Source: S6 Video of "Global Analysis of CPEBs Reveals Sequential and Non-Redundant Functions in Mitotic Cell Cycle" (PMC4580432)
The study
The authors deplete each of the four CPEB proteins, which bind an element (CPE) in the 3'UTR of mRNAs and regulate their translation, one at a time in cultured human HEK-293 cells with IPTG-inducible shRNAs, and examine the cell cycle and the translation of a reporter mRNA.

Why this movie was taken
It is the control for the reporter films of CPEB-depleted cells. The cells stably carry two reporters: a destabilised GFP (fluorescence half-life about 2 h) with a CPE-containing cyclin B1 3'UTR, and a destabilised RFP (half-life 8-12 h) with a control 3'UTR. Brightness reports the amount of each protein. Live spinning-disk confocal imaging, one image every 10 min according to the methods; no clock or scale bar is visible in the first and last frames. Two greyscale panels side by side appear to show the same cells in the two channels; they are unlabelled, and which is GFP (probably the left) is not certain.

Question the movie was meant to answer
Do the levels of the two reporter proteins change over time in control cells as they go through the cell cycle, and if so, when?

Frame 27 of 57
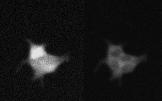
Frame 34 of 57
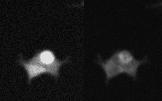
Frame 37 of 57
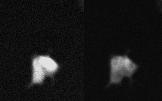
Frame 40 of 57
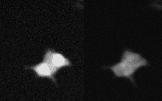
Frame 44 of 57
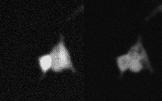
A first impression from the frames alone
The GFP/RFP ratio returns to its starting value across the two divisions, a possible post-mitotic easing of the CPE reporter. The notes' sums show the ratio up by about a quarter by frame 25 and back near its start in frames 51-57, when nothing is saturated. RFP kept rising while GFP levelled off. Slow catch-up of the long-lived RFP would explain part of this, but a shared step in synthesis should still leave the ratio raised at 9 h. A real drop in relative GFP output after mitosis is therefore possible, as expected if CPE-dependent translation is lower in G1. Clipping of GFP in frames 27-49 hides when it happened, and a cell entering at the field edge could add to the sums.

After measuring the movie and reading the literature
Reporter colour ratio rises, then falls around division
In one control film (three cells, two divisions) the green-to-red reporter ratio rises by about a quarter and then returns to near its start, largely because the supposedly constant red reporter brightens; a smaller fall is seen in the one mutated-CPE film, so the cause of the fall cannot be assigned to the CPE.

What is missing comes first. There is one control film with two divisions, no unclipped per-cell trace, no z-stack, and the one mutated-CPE film partly contradicts a CPE-specific reading. The supplementary RFP figures could not be opened.

The observation itself is sound. For three cells summed, GFP/RFP goes from 1.82 to 2.28 at frame 25, and is 1.71-1.78 in the last seven frames, when clipping is negligible. Mask size and a one-unit background shift do not change this. The timing is not known: modest hidden brightness in the clipped pixels could hold the ratio high until frame 49, but not at frame 51. The measured fall begins before the first cell separates, which is either clipping or evidence against a strictly post-mitotic event.

The return is made mainly by the red reporter. After frame 25 GFP rises 3-8%, RFP 35-39%. The paper calls RFP constant and cites this film. In a non-dividing CPEB1-depleted clump RFP stays within 123-134k and the ratio varies between 0.77 and 0.68, so red drift is not universal. Why RFP rises is untested. RFP is excluded from nuclei and GFP is not, which makes the ratio sensitive to focus and nuclear breakdown. But shape alone does not explain both films: RFP rises during compaction in the control and falls during rounding in the mutant. RFP also began rising before division in both.

The first reader argued that catch-up of long-lived RFP would leave the ratio raised at 9 h. The model agrees, giving 1.19-1.27 times the start for a 0.6 step, against about 0.97 seen. DsRed maturation was not modelled. The named refuting test, the mutated-CPE film, has no rise before division, but its ratio also falls, from 0.83 to 0.73-0.74 between spread states before and after division. It had already drifted from 1.15 to 0.83, so this may not be linked to division. A larger fall in the control rests on one film against one. One CPEB3-depleted cell gave a weak, similar fall.

The biology proposed is the paper's own: the burst ceases once cells divide, FACS GFP drops from about 52 to 39 units by 9 h, and tails are said to shorten. Against it, FACS mutant GFP also falls slightly, and summed GFP in this film does not fall. The nearest independent study opened found no 3'UTR enhancement in mitotic block and measured only at stable cell shape.

Verdict: observation real in 1 of 1 control film; cause undecided; intended meaning already in the source. What is left is a caution that RFP is not constant here.

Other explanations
1. Real CPE-dependent easing after mitosis as the main cause of the fall in this film (about 25%). For: control FACS GFP falls from about 52 to 39 units between 5 and 9 h; the S6 fall (22-26%) exceeds that in S11 (11-13%), 1 film against 1; a shared synthesis step of +0.6 would leave the ratio at 1.19-1.27 at 9 h, while the film is at about 0.97. Against: summed GFP does not fall (1 of 1 film); the mutant also falls; FACS CPE-minus also falls, about 35 to 31.
2. Slow catch-up of long-lived RFP after a shared rise (about 12%). For: RFP does rise later than GFP. Against: same model; inferred RFP synthesis must go from 3.6k to 8.3k per h and back to about 6k (10 h half-life). DsRed maturation delay was not modelled.
3. Clipping as cause of the return (under 3%): end points nearly unclipped, unclipped-pixel ratio agrees. It remains the likely reason for part of the apparent fall in frames 27-49.
4. Edge cell (under 2%): excluded, unchanged.
5. GFP bleaching (about 3%): S7 GFP falls by about 12% and recovers, S6 GFP rises for 25 frames; no dedicated test.

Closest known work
PMC4580432 (source, opened): nearest; same film; already claims a burst that ends after division and a FACS decline. Differs: RFP called constant, no ratio trace. Left as new: only the measured RFP rise and ratio path in one film. PMC3772928 (opened, passages): live single-cell work with human cyclin B 3'UTRs; no enhancement during mitotic block in U2OS, HeLa, RPE-1; measures in windows of stable shape because shape changes alter intensity. Differs in fusion reporter and cells. PMC4548207 (opened, passages): ribosome profiling of RPE-1 cells in G2, M and G1; it is the genome-wide design for the same phase comparison; the passages read gave no cyclin B1 or CPE-reporter result. PMC5089860 (not opened, abstract): CPEB4 activated by phosphorylation in M-phase. PMC4725204 (not opened, abstract): modelling of two-colour timers.

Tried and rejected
Whole-panel sums with median background exaggerated the rise (about 1.5 to 2.3): background median is biased and panel widths differ. Clipping and edge cell as causes of the end-point return: rejected. Synthesis rates from summed traces: run but not relied on. My first view that optics drives most of the RFP rise: weakened, because S6 and S11 respond oppositely to rounding. S9 cell: noisy and clipped. S11 frames 52-61: touch the crop edge, and their ratio rises from 0.66 to 0.79, so not used. Per-cell masks in S6: not attempted, as the cells overlap. Fig I/J images: not served.

